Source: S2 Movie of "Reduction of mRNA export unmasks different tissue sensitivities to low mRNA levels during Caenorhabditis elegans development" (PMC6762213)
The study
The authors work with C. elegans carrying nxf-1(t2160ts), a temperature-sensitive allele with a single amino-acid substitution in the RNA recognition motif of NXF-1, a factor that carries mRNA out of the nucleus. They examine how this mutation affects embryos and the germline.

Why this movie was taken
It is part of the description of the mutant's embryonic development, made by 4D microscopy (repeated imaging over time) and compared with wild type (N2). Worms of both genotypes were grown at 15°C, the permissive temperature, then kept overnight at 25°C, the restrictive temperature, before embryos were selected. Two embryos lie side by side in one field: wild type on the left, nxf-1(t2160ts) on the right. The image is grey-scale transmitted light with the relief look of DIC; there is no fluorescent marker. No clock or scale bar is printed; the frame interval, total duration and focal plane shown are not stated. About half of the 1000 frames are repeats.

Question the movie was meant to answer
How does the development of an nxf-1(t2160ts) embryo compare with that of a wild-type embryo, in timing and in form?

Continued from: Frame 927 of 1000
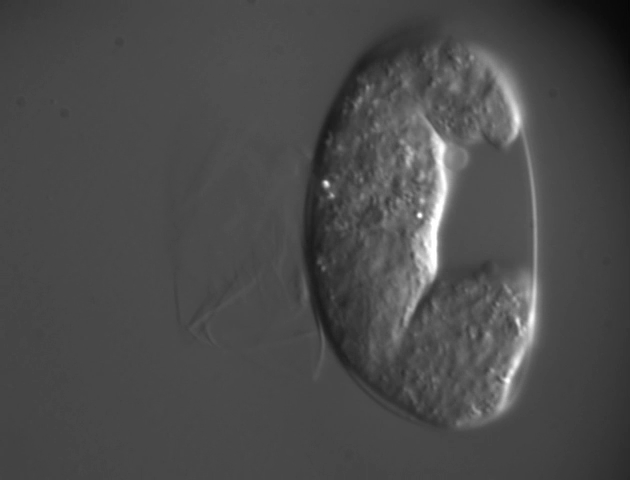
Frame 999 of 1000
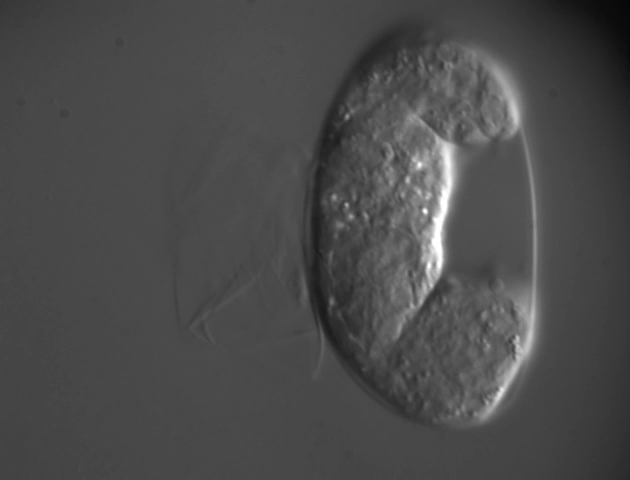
The mutant ends the movie arrested as a short, thick, folded body, about 1.5 egg lengths along its midline, still inside its shell long after its neighbour hatched. It keeps its C-shape, with only small movements: the presumed head lobe's outer flank briefly draws in from the shell, then fills out again, while the inner flank shifts slightly. This fits feeble muscle contraction or tension in the body wall, and because the larva is gone, contact cannot explain it. No abrupt reversal recurs.

Inside the trunk, a smooth, granule-poor region becomes outlined by fine curved lines, between the granule-rich midbody and the presumed head lobe. It could be a pharynx next to intestine, which is the right order for foregut and midgut, although a focus shift could have revealed it. Some tissues have therefore probably differentiated while body shaping failed.

Small round bodies appear beside the tail lobe and fade again, perhaps shed cells or blebs drifting through focus. Impaired mRNA export remains a plausible cause, untested here.

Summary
A C. elegans embryo first divides using maternal supplies. Epidermal contraction and, later, muscle then lengthen it inside a fixed eggshell. No clock is shown, so times are frame numbers. Both embryos became masses of small cells by frame 127, so the mutant's residual NXF-1 activity or maternal products supported cleavage. The wild type bent by about frame 253–261, began moving near 333, reached roughly twofold by 379, and was slim and rolling by 505. It hatched between 683 and 685 and was gone after about 837.

The mutant bent only around 335–343, with a lumpy outline. It narrowed at mid-body by 505 and began moving abruptly near 549. It then flexed toward its dorsal side, where tissue crumpled into a bulge (549–615), flipped back (617), and reversed between S and C postures up to 763, probably by muscle contraction. It lengthened modestly, from about 1.1 egg lengths at 505–643 to 1.4–1.5 from 701 on, but never became a slender worm. At 999 it was still short, thick, folded and unhatched.

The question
The movie answers clearly for this pair, but only partly for the genotype. The mutant completes many cleavages, then falls progressively further behind: about 75 frames at bending, and about 215 frames at first movement. It elongates poorly and unevenly. Its coarse, creased body contrasts with the smooth, rolling wild type at 555 and 617. At 727 the wild type is a free larva, while the mutant remains thick inside its shell; at 999 it still has not hatched. Form is therefore abnormal as well as timing. One embryo per genotype, unmatched starting ages and no stated frame interval prevent converting the lag to hours. The movie cannot show that defective mRNA export is the cause.

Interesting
1. The mutant's bulge grew on the side that shortened and flattened when that side was stretched (549–617). It is probably dorsal tissue folded by muscle flexing a short, thick body, perhaps with unevenly stiff or weakly adherent epidermis, rather than a rupture; rolling could contribute. Confidence is moderate for folding and low for the epidermal defect. Imaging junctions (DLG-1 or AJM-1 reporters) and epidermal actin in three dimensions would test this.

2. The mutant flipped repeatedly (617, 675–709, 737–763) yet gained little length. The flips resemble the early dorsal-ventral flipping of wild-type embryos, which does not need synapses (PMC9448323), and the first came while the neighbour was still in its shell, so nudging is not required. It is unlike Pat mutants, which are paralysed and stop at twofold (PMC3419604). Muscle probably works, but its force may not be transmitted properly to epidermis. Confidence is moderate to high for muscle activity and low for the cause. A muscle calcium reporter and staining of muscle attachments would test it.

3. Refractile granules became concentrated in the midbody (by 801), and a smooth region outlined by fine lines appeared beside them (clearest 939–999). These could be intestine next to pharynx, meaning some organs differentiate while shaping fails. Confidence is low to moderate, because focus may have changed. Pharyngeal and intestinal reporters, gut-granule birefringence and tissue-specific NXF-1 rescue would test which tissues are affected.

